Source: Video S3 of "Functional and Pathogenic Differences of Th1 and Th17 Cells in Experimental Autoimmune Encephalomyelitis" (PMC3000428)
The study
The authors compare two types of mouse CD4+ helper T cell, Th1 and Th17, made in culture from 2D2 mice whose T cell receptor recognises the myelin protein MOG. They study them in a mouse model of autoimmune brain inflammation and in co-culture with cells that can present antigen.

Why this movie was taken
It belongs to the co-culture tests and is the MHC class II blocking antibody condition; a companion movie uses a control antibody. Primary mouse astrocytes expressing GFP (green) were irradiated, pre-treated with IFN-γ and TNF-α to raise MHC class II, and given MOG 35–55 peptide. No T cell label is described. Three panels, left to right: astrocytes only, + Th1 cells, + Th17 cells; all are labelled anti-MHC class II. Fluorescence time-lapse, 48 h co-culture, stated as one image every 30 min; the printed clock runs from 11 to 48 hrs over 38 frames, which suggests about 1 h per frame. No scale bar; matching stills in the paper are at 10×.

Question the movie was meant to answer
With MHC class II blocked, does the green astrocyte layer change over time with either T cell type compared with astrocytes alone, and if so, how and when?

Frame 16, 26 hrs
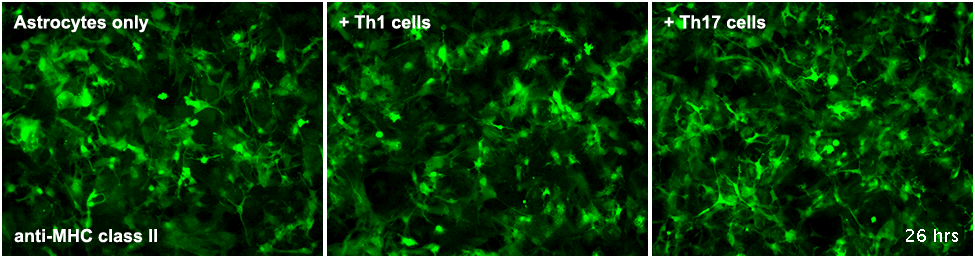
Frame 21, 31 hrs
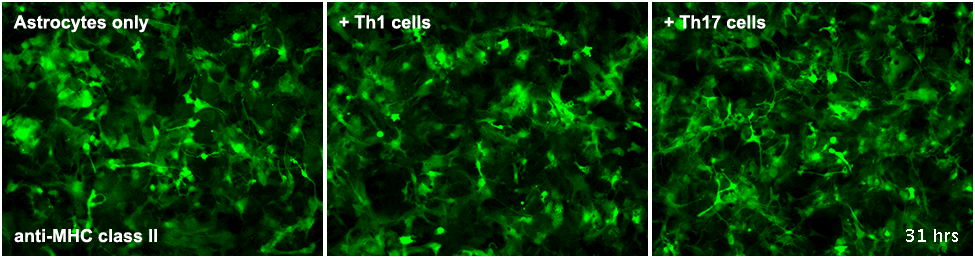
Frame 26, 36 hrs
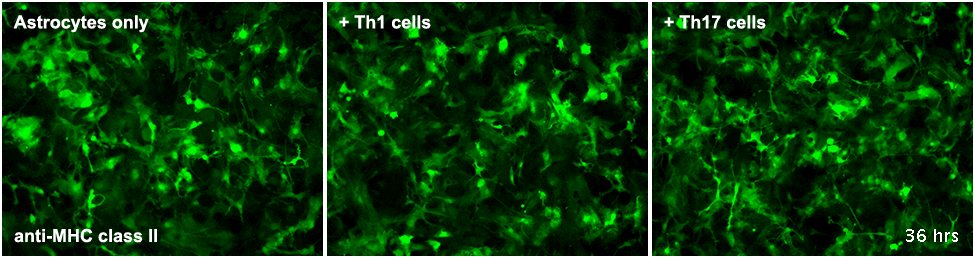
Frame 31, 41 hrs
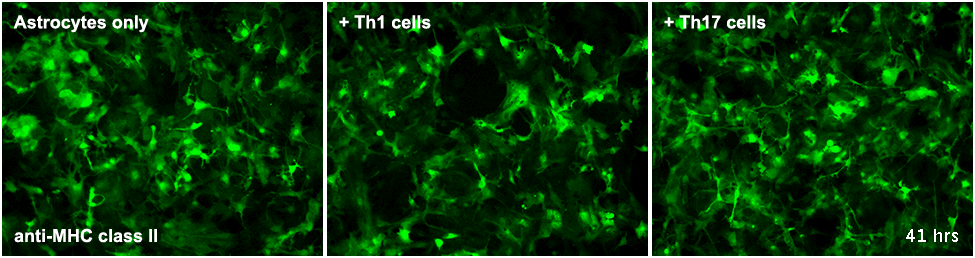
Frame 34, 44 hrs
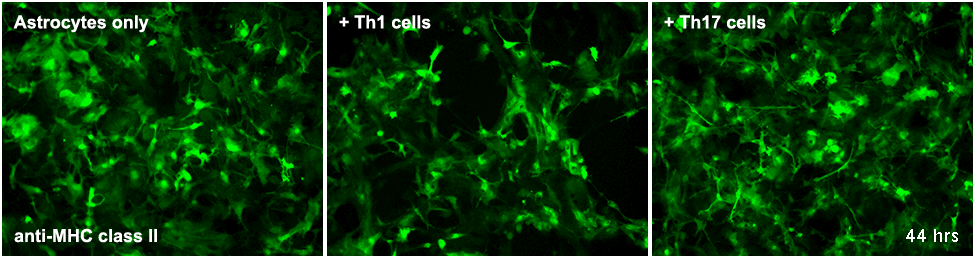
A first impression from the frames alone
Branched cells form rings around small round dark spaces hours before the layer opens. Frames: thin GFP-lined rings, single or clustered, are recognisable from about 24 h, become clear at 28 to 33 h and are still present at 40 to 42 h. They therefore precede the first gap by more than ten hours. A few dark spots within bright cells appear earlier. Inference: phagocytic cups or enclosed unlabelled T cells (cell-in-cell capture), or large vacuoles from macropinocytosis or stress. If they hold T cells, the astrocyte culture could be removing attackers or giving them close contact.

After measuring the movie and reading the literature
Branched glia carry rounded rings before layer opens
In one Th1 culture, blind scoring found 7 ring views at 6 sites, some more than ten hours before the cell sheet opened; what the rings hold is untested, with wrapped T cells or dead cells and fluid bubbles both possible.

What the rings contain is untested, and no available measurement can settle it: the T cells carry no label and there is no transmitted-light image, death dye or optical section.

The rings themselves are real. In the Th1 panel of Video S3, small bright branched cells carry thin closed green circles with dark centres. Blind scoring of shuffled crops from eight time points found 7 clear views at 6 sites among 44 candidates. One cell at upper right shows a ring from about 24 h; one at lower right carries one to four from about 27 to 42 h, rearranged between hourly frames. Isolated rings appear by eye at 13 and 19 h. Gaps begin to spread at about 38 to 40 h, so rings come more than ten hours earlier. Fifteen hand-picked views at about three sites measured 5.3 +/- 0.8 pixels across, but hand-picking favours similar sizes, and centres were close to background at only one of the sites.

Specificity is weak. Pooled, 12 of 152 candidates were clear rings with T cells (11 sites) and 3 of 107 without (3 sites). The excess comes mainly from the S3 Th1 panel. S3 Th17 gave 1 of 68 and S3 astrocytes alone 0 of 34, but in S2 Th1 and Th17 had two views each and astrocytes alone one. The automatic count went against the claim: it was highest in Th1 supernatant, which holds no T cells, and higher in S3 Th17 than S3 Th1. It also responds to meshes and bright-cell gaps. Followed in time, without blinding, the three no-T-cell cases were a fork mesh, a passing hole and a lacy cell. This is a trend in one panel, not a test passed.

My best guess is phagocytic wrapping of T cells or corpses, perhaps by residual microglia. The donors are beta-actin GFP mice and the cultures were only majority astrocytes; conventional astrocyte cultures can exceed 15% microglia. Fluid vacuoles and curled processes remain serious rivals. Nothing shows that rings cause, delay or predict the opening.

The paper does not mention rings in the passages read; Figs 6 and 7 give areas and 48 h stills. The nearest opened paper shows cultured astrocytes engulfing whole dead cells into vacuoles; hepatocytes engulfing live CD4+ T cells is also published. What is left as new is only the unreported rings and their timing here. A second-colour T cell label, a microglial marker and a death dye would decide.

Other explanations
(1) Fluid vacuoles or macropinosomes, or cytokine stress in activated glia, about 32%. For: holes inside bright cells, some in cultures without T cells; rapid change. Against: thin rings protruding from the cell; 0 clear among 26 supernatant candidates, although the automatic count was highest there. (2) Processes curling or meshing round gaps, or T cells only resting on the surface, about 20%. For: astrocyte-only loops and fork meshes. Against: clusters of closed round rings at one cell for about 15 h. (3) Compression or imaging artefact, about 3%: rings stay with individual cells over many frames.

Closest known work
Nearest, opened: PMC3312890, time-lapse of cultured mouse astrocytes gathering and engulfing whole dead cells into cytoplasmic vacuoles. Same: glial culture, round bodies in vacuoles. Different: injured neural cells, no T cells, contents proven. PMC7057271 (opened): hepatocytes engulf live CD4+ T cells in large vesicles, independent of antigen; different host. PMC3419615 (opened): over 15% microglia in conventional primary astrocyte cultures; identity support only. PMC4596010 (abstract only): microglial phagocytic cups in developing cerebellum. Searches in checks found no glia-engulfing-encephalitogenic-T-cell co-culture; not proof of novelty. Left as new: only the unreported rings and their timing in this movie.

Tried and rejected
Closed-basin hole counting missed thin rings: dropped. Ring-template counting finds the hand-seen rings but also meshes and printed labels, and does not separate conditions; used only to supply blind candidates. A parallel run over all movies gave no output. Th1 specificity: not supported by S2. Not tested: whether rings mark where gaps open; blind counts in S4 Th1, S5 Th1 and S6.

